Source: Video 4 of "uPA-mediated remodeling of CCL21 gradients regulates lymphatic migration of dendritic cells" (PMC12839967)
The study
The authors use mouse skin, lymph nodes and cultured cells to ask how the plasminogen/plasmin system and CCL21 relate to DC migration via lymphatic vessels.

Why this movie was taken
It illustrates an in vitro crawling assay. Primary lymphatic endothelial cells (LECs, gray) from wild-type mouse lymph nodes were grown as a monolayer in a collagen- and fibronectin-coated channel slide. LPS-matured, bone marrow-derived DCs from CD11c-YFP mice (green, YFP) were added on top, and non-adherent cells were rinsed off before filming. The assay was run with or without plasminogen or plasmin, with a ROCK inhibitor as a control; the caption does not say which condition this is. Single panel, transmitted light plus green fluorescence, 20× objective. The caption gives 30-s intervals for 30 min; the printed clock runs from 0:00:00 to 0:28:46 over 48 frames (about 37 s per frame). Scale bar 50 µm. The paper does not identify the non-green round cells.

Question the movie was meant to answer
How do DCs behave on an LEC monolayer over about half an hour: do they move, how fast, and with what directionality?

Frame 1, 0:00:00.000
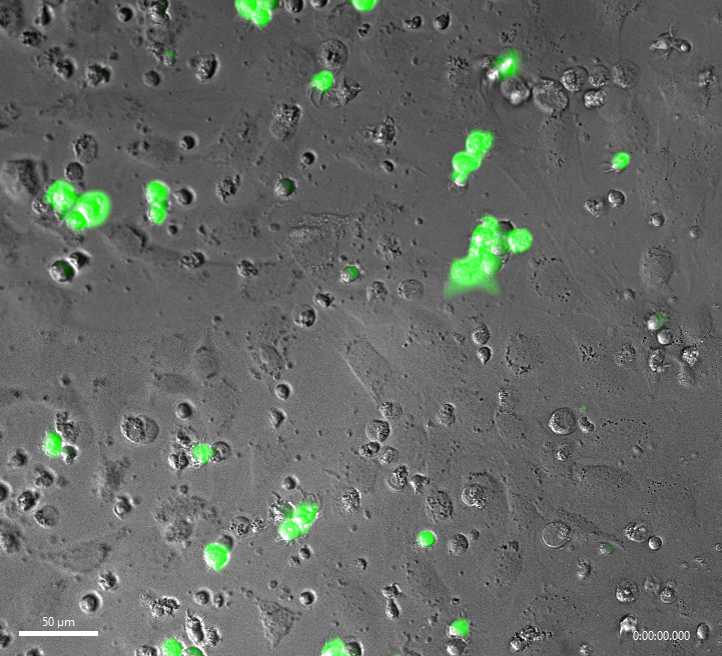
This is a reduced model of a lymphatic vessel lining: LPS-matured DCs on a flat sheet of lymph-node LECs. From other work, maturation raises CCR7 on DCs, and LECs supply its ligand CCL21, whose basic tail holds it on cell-surface and matrix glycans; plasmin can cut that tail and release a soluble form. DCs crawl by pushing actin-rich protrusions forward, while ROCK-driven myosin contraction helps free the rear. With no evident flow or imposed gradient, the assay asks whether contact with LECs and any CCL21 they present supports crawling, and how fast and straight it is.

At the start, the LECs lie spread so thin that transmitted light shows mainly faint outlines and granular cell bodies. The YFP-positive DCs are mostly compact, about 10–15 µm across, and many sit in clusters of two or more, probably adhering to each other. Several bear fine, hair-like processes, and one cluster has a broad fan at its edge, either a spread lamella or out-of-focus glow. Few single DCs show a clear front and rear. YFP varies widely between cells, so some unlabelled round cells could be low-expressing DCs; others may be dying or detached cells. Rinsing suggests the DCs are attached, but motility cannot be judged yet.

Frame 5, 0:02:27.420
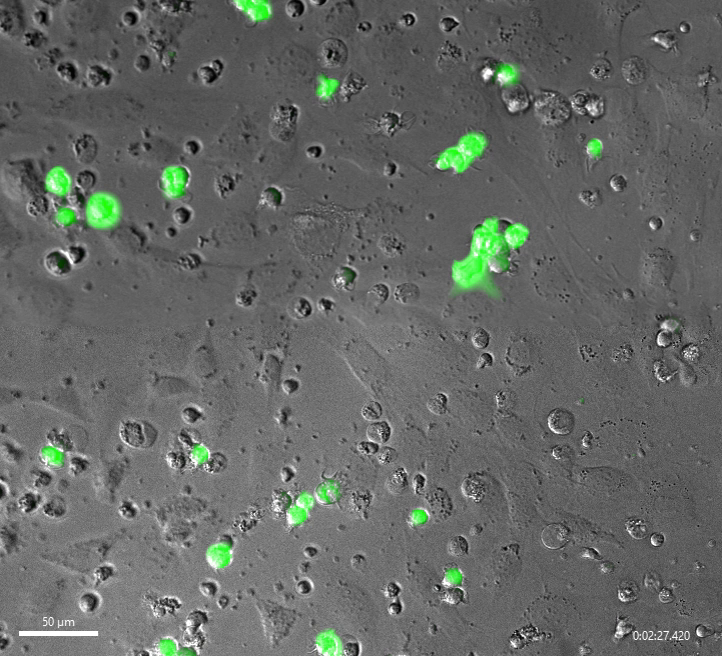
The DCs are attached and crawling, and they do so individually: over about 2.5 minutes several shift 15–30 µm while most LECs stay put. A lone DC moves about 19 µm (roughly 8 µm/min net) and ends with thin processes behind its compact body, probably retraction fibres left by an advancing, contracting cell. Another travels about 30 µm in uneven steps, together with the same unlabelled partner. Paths differ between cells, which argues against stage drift or flow, though this is too short to judge persistence.

Cell–cell contacts are also reversible. One DC stretches away from a cluster of three and separates, another group loosens, and a two-cell pair moves about 16 µm while compacting. Traction on the substrate probably now exceeds adhesion between these cells. The largest cluster and its broad fan barely change. Unlabelled and faint-YFP cells also shift and extend fine processes, so at least some are alive, possibly low-expressing DCs.

The LEC sheet is not wholly passive: one spread LEC slides its granular cell body about 10 µm, probably by contraction or release of tension. Whether CCL21 drives the DCs cannot be seen here.

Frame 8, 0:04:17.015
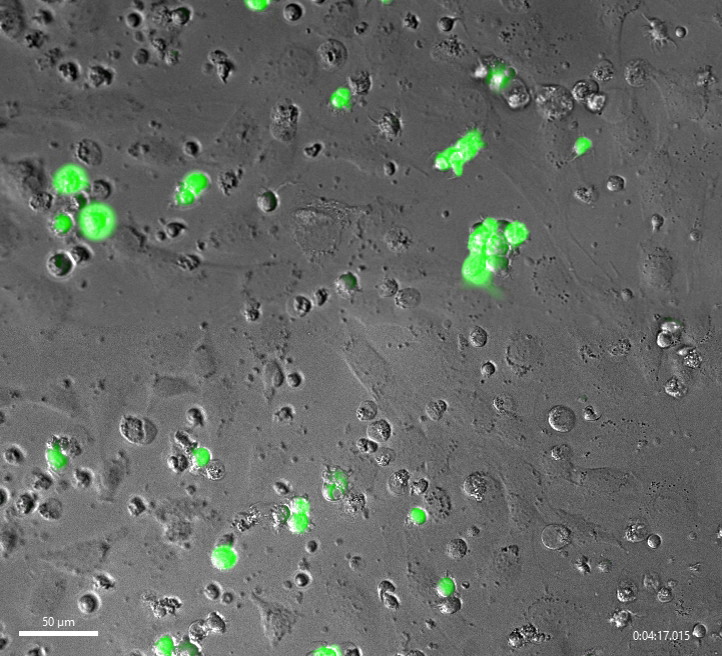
The DCs keep crawling, but in bursts and each at its own pace. A single DC beside a spiky unlabelled cell covers about 11 µm in the first 37 s, turning ragged and elongated, then slows and rounds up beside it. This fits cycles of protrusion, adhesion and rear contraction. The DC that had travelled with its unlabelled partner now steps about 7 µm one way and 8 µm back, so its earlier run does not persist. The lone DC slows to about 4 µm/min net but becomes more elongated, with a thin process. Another single DC hardly moves. One large, blurred YFP cell jumps about 14 µm in 37 s and then slides back, with no visible lamella, so it may be only loosely attached.

Contacts are being remodelled without necessarily breaking: the compact pair reopens into two distinct cells, one leading by a short distance while they stay in contact. The largest cluster holds together, but its fan narrows and shortens, more consistent with a retracting lamella than with glow alone, though defocus may contribute. One unlabelled cell spreads into a spiky, star-like form, supporting the view that some are living DCs. The LECs shift by no more than about 2 µm.

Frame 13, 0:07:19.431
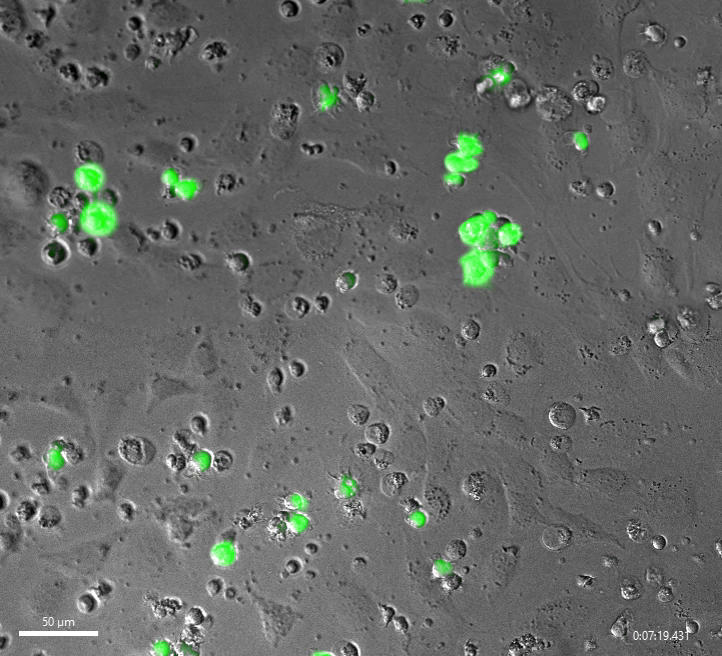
The weakly YFP-positive and unlabelled cells include the best crawler so far, which strengthens the view that some are low-expressing DCs. A faint-YFP cell holds still for about 36 s with fine processes extended, jumps roughly 17 µm in the next 36 s, then continues at 8–9 µm per frame the same way. It covers about 43 µm (14 µm/min) almost straight. Pausing, then lurching forward, fits adhesion giving way to contraction and release, though neither is visualised.

Others spend their motility without travelling far. The DC that first travelled with its unlabelled partner reverses repeatedly and nets only about 12 µm, while the DC that made the last burst throws out branched, spiky processes. A two-cell YFP pair pivots about a quarter turn while staying in contact, probably because each pulls on the substrate in a different direction. With such mixed directions, no shared guidance cue is apparent.

The large cluster's fan is gone, supporting retraction. The star-like unlabelled cell has moved roughly 20 µm and rounded up next to the spiky DC and its neighbour, so it is motile too. The LECs stay in place.

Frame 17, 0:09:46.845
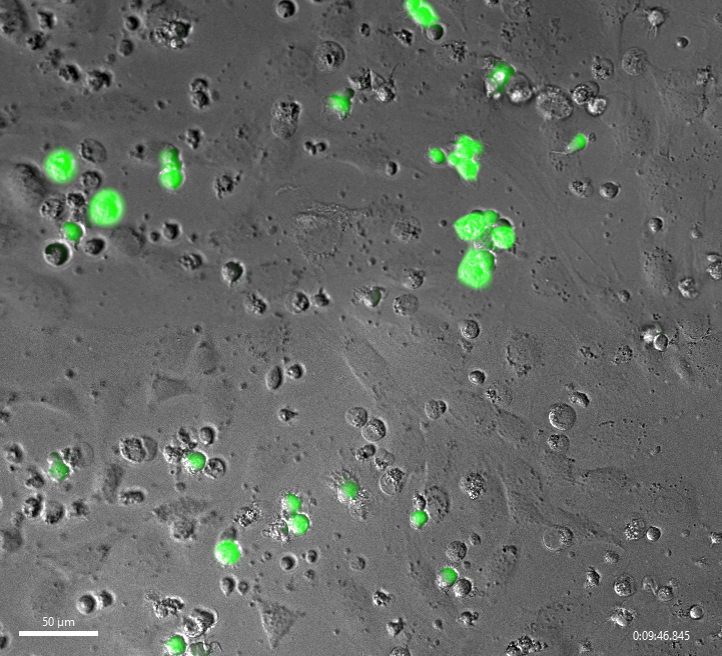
The DCs are now loosening their clusters more than travelling far. In the three-cell YFP group, one DC stretches out sideways over two frames, then sits almost or fully free, about 19 µm from its start; its pull on the substrate has probably outgrown its adhesion to neighbours. Two large, bright cells that sat close together also part: one glides about 20 µm (8 µm/min), fairly steadily before slowing, while the other shifts about 8 µm at roughly a right angle to it. Both look slightly out of focus, so they may rest on other cells and be only loosely attached.

Elsewhere, effort again yields little displacement. A single DC moves out about 9 µm, curls into a crescent and returns, ending elongated with a thin tail, while another spreads a halo of spiny processes in place. The pair in contact pivots further. A faint-YFP cell covers 18 µm, mostly in the last two intervals, supporting burst-like crawling. Directions remain mixed and the LECs stay put, so no shared guidance is evident.

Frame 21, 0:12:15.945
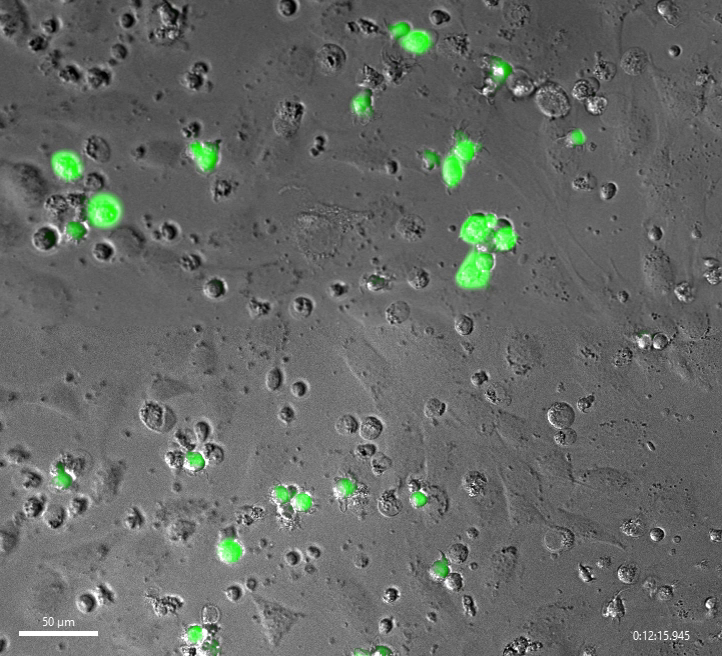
The DCs keep crawling in bursts, and travel is now shared between single cells and pairs. One YFP pair covers about 24 µm (roughly 10 µm/min net) while its partners swing together into a compact, ruffled mass beside an unlabelled cell. Adhesion within the pair therefore does not prevent travel, although whether both cells pull or one drags the other is unclear. A second pair pivots by roughly 50° with little net advance, which fits poorly aligned traction.

Single cells show the stop-and-go cycle. One DC moves about 12 µm in 37 s, then stalls against a large unlabelled neighbour; a faint-YFP cell jumps about 13 µm, pauses with a process out, then moves about 6 µm in a new direction. The tailed DC draws in its tail and rounds up, probably through rear contraction.

The three-cell group stretches into a spiny chain, its freed member staying close by. The largest cluster holds. Headings still differ and the LECs stay put, so speed is not translating into shared directionality.

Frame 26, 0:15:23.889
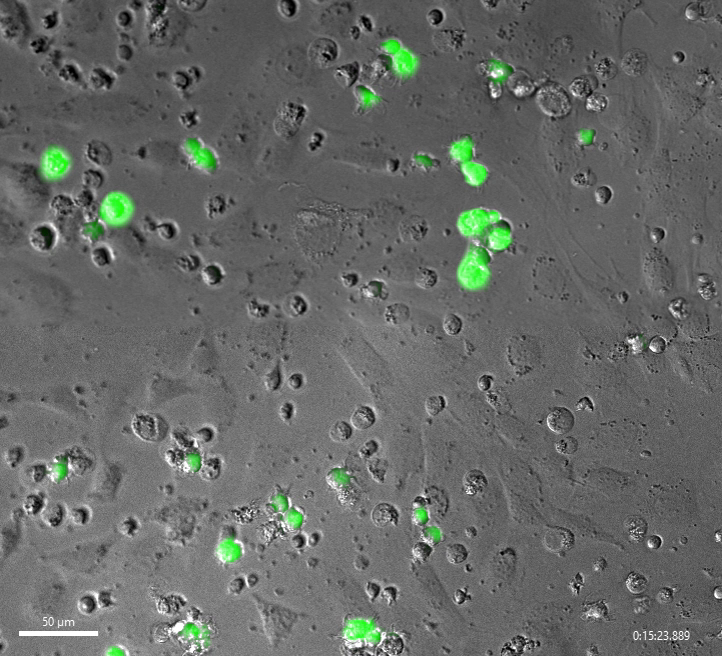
The crawling DCs are now meeting as well as parting. Two DCs that began about 47 µm apart close to about 14 µm. One advances roughly 30 µm at an even pace (about 12 µm/min) over four intervals, then slips back about 7 µm, while the other drifts about 11 µm toward it, mainly at the end. Chance encounter between wandering cells would suffice; local attraction between DCs is possible but untested. A YFP pair near another DC also travels about 14 µm together and narrows that gap.

Elsewhere, contacts persist under strain. A touching pair pivots about 50–60°, over half of it in the last 37 s, and is drawn into a dumbbell, probably as each cell pulls separately. The two large bright cells separate by a further 12 µm; the faint-YFP cell beside one of them creeps 12 µm the same way, star-shaped, either crawling or towed.

A spiny DC cluster has moved into view. The largest cluster and the LECs barely shift, and headings still differ.

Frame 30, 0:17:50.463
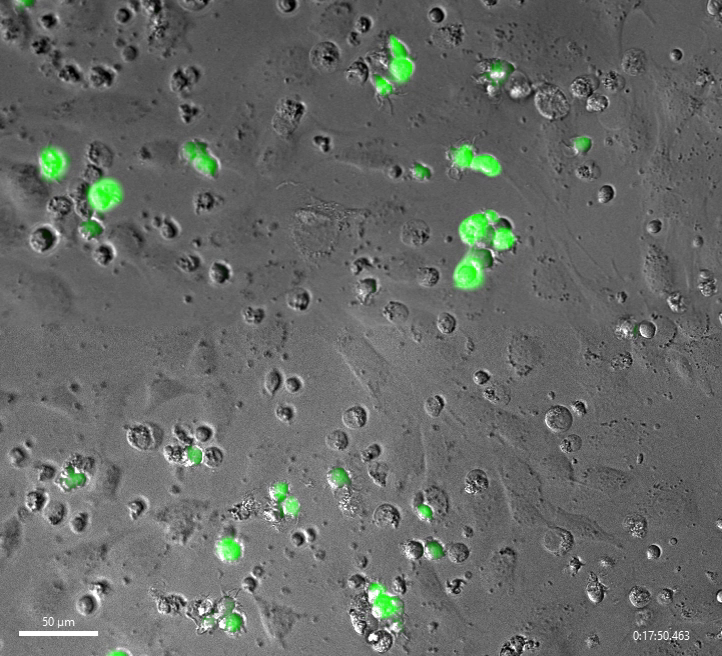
The DCs now move whole groups as well as single cells. A YFP cluster with unlabelled companions advances about 23 µm (9–10 µm/min net) at a fairly even pace, stretching along its path, so contacts can survive sustained travel; which cells pull is unclear. In the spiny cluster, one DC shifts about 25 µm while the group spreads out, probably stretching those contacts.

Encounters remain mixed. A single DC closes from about 33 to 16 µm of a YFP pair, whereas another DC leaves its partner and settles between two unlabelled cells. The dumbbell pair pivots steadily by another 40° with little advance.

The two large bright cells come about 10 µm closer again, and both shift briefly the same way and back while the LECs stay put. This supports loose attachment, so I would no longer count their earlier parting as clear crawling. The faint-YFP neighbour stays behind, which argues against tight towing. Headings still differ.

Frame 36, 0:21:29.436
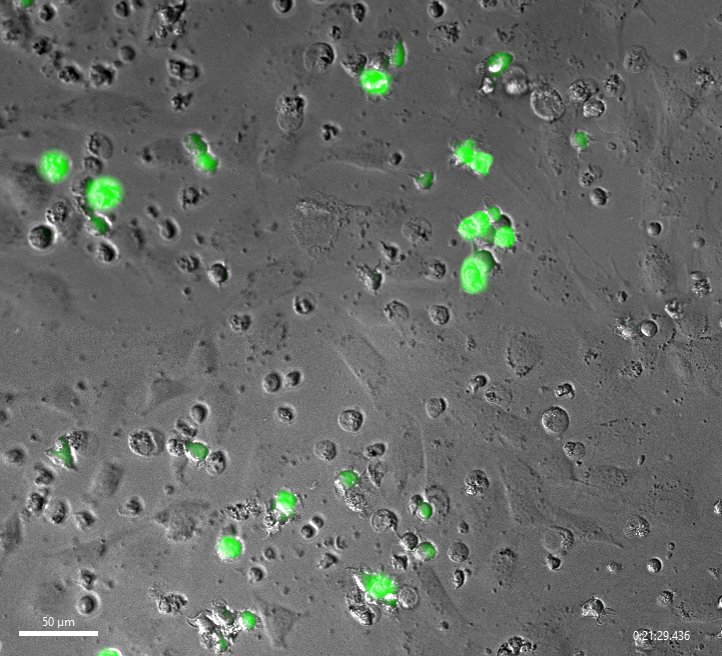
The DCs now put more motility into rearranging their contacts than into travel. In the three-cell YFP group, the large DC joins the smaller one, pushes a pointed process away from the elongated third cell, then draws up into one rounded mass after about 18 µm (5 µm/min net). The third cell is left behind, so one contact forms as another gives way. Two other DCs close the gap between them and overlap within about 75 s; this is probably tight adhesion, not fusion. One YFP pair stretches, then pivots and compacts, while another lengthens across a narrow waist.

A faint-YFP cell changes shape in place, then moves about 16 µm in its last two intervals and ends sharply angular, fitting burst-like crawling. The travelling cluster advances about 16 µm over some 3 min, slips back to about 10 µm net and spreads long spines.

One large bright cell swings about 13 µm out and back, again suggesting loose attachment. One spread LEC starts to move: its granular cell body lurches about 6 µm in one interval near the end, probably recoil or contraction after a contact gave way, while the other LECs hold. The largest cluster holds, and headings still differ.

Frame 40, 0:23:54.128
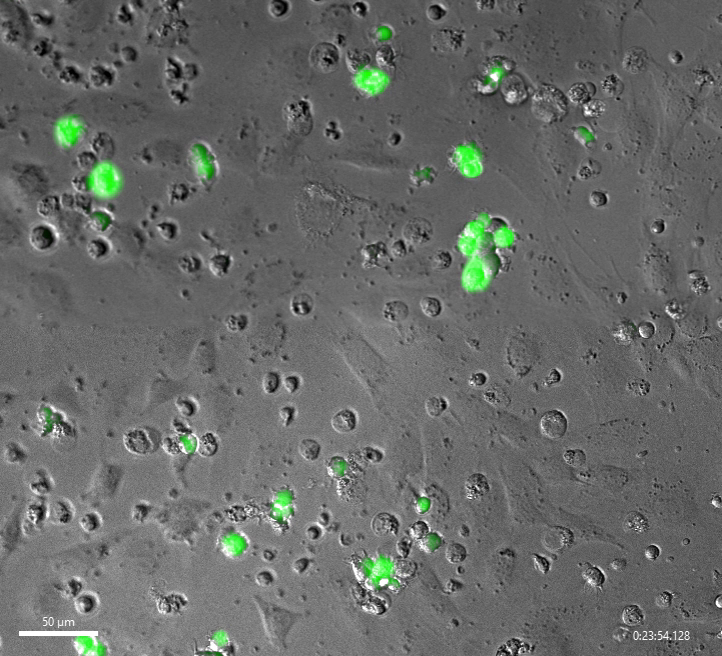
Travel has picked up again, while other DCs spend their motility packing against neighbours. The angular faint-YFP cell hesitates, covers most of its path in about 36 s, then slows, netting about 24 µm (10 µm/min) with an unlabelled cell alongside and adding to the stop-and-go pattern. The third cell of the earlier three-cell group instead moves away fairly evenly, about 17 µm (7 µm/min), rounding up as it goes, so that contact is giving way without a visible lurch. A spiny group moves partly out of view.

Elsewhere the waisted pair narrows further, then draws into one elongated body, and another pair pivots and compacts. A different compact YFP mass resolves into two lobes, favouring close adhesion over fusion.

One large bright cell jumps about 18 µm in one interval with short processes trailing, and has not swung back, so crawling is possible; yet its neighbour drifts about 9 µm the same way, leaving loose attachment plausible.

The shifting LEC slides its cell body a further 11 µm or so, slowing as it goes, which fits recoil or contraction of that cell better than movement of the whole sheet, since other LECs stay put. DC headings remain mixed overall.

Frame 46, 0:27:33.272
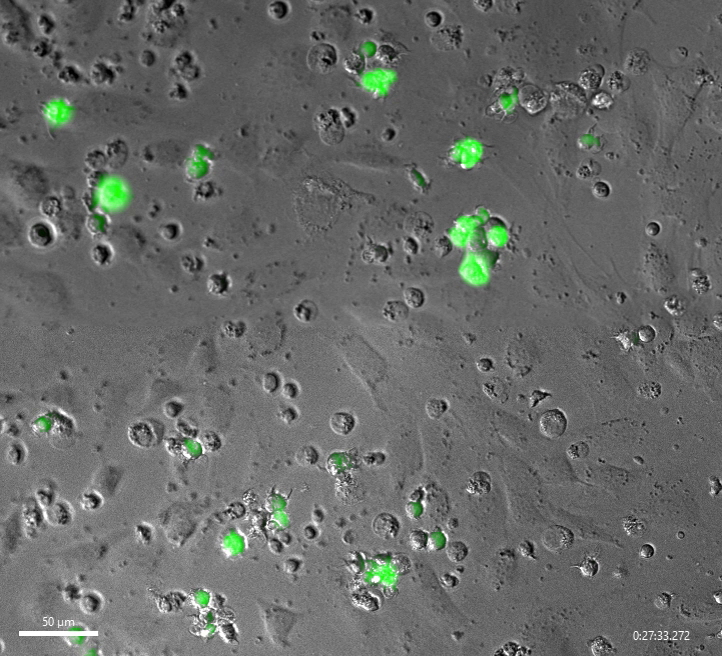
The DCs again alternate between holding and lurching. The spiny group that had slipped partly out of view comes back with its unlabelled companions: its leading YFP cell nets about 28 µm (8 µm/min), nearly all in the last 75 s. By contrast, a YFP cell beside a row of unlabelled neighbours moves about 18 µm (5 µm/min) in a fairly even slide. A small DC and its larger neighbour close from about 31 to 22 µm.

The two large bright cells separate by about 23 µm in opposite directions. The one bearing spines and a trailing fibre makes most of its 14 µm move in one interval, so I would now favour crawling for that cell over the passive drift I suspected; the other remains ambiguous.

The elongated body formed from the waisted pair resolves into two lobes, supporting adhesion over fusion, and a spiny cluster also reopens. The largest cluster stays put. The LEC that had been shifting moves only about 4 µm more and settles, while its neighbours stay in place. Headings remain mixed, so no shared guidance has emerged.

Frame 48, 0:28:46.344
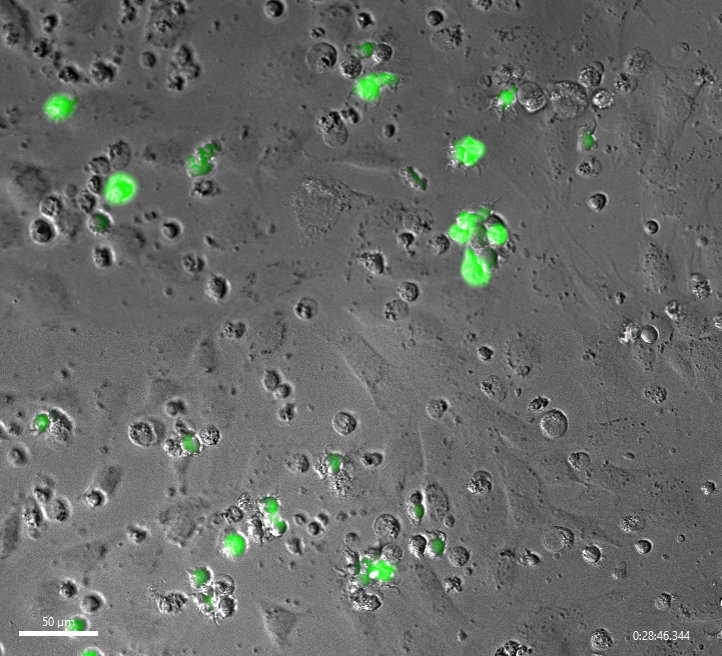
The movie ends with DCs still in stop-and-go motility, so crawling on the LEC sheet has lasted almost half an hour; without a run lacking LECs, the movie cannot say that LEC contact sustains it. The spiny group and its unlabelled companions move about 14 µm together (11 µm/min net), mostly in the first 36 s, ending more tightly packed. Adhesion again survives travel, though which cells pull is unclear.

Other DCs mainly change shape. One ragged YFP pair stretches into a narrow chain, and a bright DC in another group extends a side arm as its body shifts only about 6 µm. The large bright cell that bore a trailing fibre advances about 4 µm and no longer shows it, consistent with rear retraction. An unlabelled cell jumps about 9 µm, then stops and rounds up.

The largest cluster and LECs stay put. Overall, active cells typically net 5–14 µm/min over short windows, in mixed directions, while many barely travel. This resembles unguided crawling; without the treatment identity or a comparison, it cannot reveal CCL21's or plasmin's role.

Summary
From other work, mature DCs crawl along lymphatic endothelium by extending processes at the front and retracting the rear, with CCR7 and LEC-bound CCL21 helping (reviewed in PMC3856852); none of these molecules is visible here. At 0:00 the DCs are mostly compact, many in clusters. By 2:27, several have shifted 15–30 µm over an almost stationary LEC sheet. From 4:17 to 12:15, single cells pause and lurch, extend and retract spines, and loosen from neighbours, while touching pairs pivot or travel together. From 15:23 to 17:50, DCs also meet, and a YFP cluster with unlabelled companions moves as a group. From 21:29 to the end, contacts tighten and reopen, favouring adhesion over fusion, and another spiny mixed group advances until 28:46. The largest cluster reshapes but barely travels. Nearly all LECs hold their place, but one slides its cell body about 10 µm at the start and 16–21 µm between about 20:17 and 25:43. DCs therefore stay motile for half an hour, but much of their activity goes into changing shape and contacts, probably because traction is balanced by adhesion or often redirected.

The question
Partly answered. The DCs do move: active cells net 5–14 µm/min in bursts of a few minutes (2:27, 7:19, 27:33). Eight YFP cells or pairs could be followed throughout. Their frame-to-frame speed averages about 5 µm/min (1.7–8; shape changes inflate it, and the lowest value comes from a nearly static cell). Their net travel in 29 min is only 10–53 µm (0.4–1.9 µm/min), a net-to-path ratio of 0.09–0.26, and successive steps are almost uncorrelated in direction, so persistence is low. The exception is a faint-YFP cell that covers about 64 µm in its first 10 min at a ratio near 0.7. Net headings of the tracked cells show no clear common direction, though the sample is small. In mouse ear lymphatic capillaries DCs also mix patrolling with arrest, about 30% being arrested for more than half the imaging period (PMC6440485). With the treatment unstated and no comparison, the movie cannot show what CCL21 or plasmin does.

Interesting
1. Mixed groups of YFP-positive and unlabelled cells travel together (17:50, 28:46). Adhesion may let a few cells pull others. The joint movement is clear; who pulls is not. Test with traction-force imaging, differently labelled DCs and blocking of candidate adhesion molecules.

2. One DC moves about 27 µm by 7:19, then stays within about 10 µm of that place to the end, still jittering and changing shape. It may be held by a local adhesive or CCL21-rich site, or have changed its own state. The confinement is clear, the cause a guess. Test by imaging surface CCL21, integrin ligands and LEC junctions beneath confined and moving DCs.

3. Faint-YFP cells include the fastest crawler (14 µm/min, 7:19), and some unlabelled cells extend spines and move. Reporter level may mark maturation or cell type, or be unrelated to motility. YFP in the eight followed cells also falls to roughly 30–80% of its starting signal, probably by bleaching, so late brightness is a poor guide to identity. Test by staining for CD11c, MHC II, CCR7 and viability after tracking.

4. One LEC shifts in two decelerating moves while its neighbours stay (0:00–4:17, 20:17–25:43). It may recoil after losing a contact, or contract. The movement is clear, the cause a guess, and no DC is seen to trigger it. Test with junction and myosin reporters in the LECs.

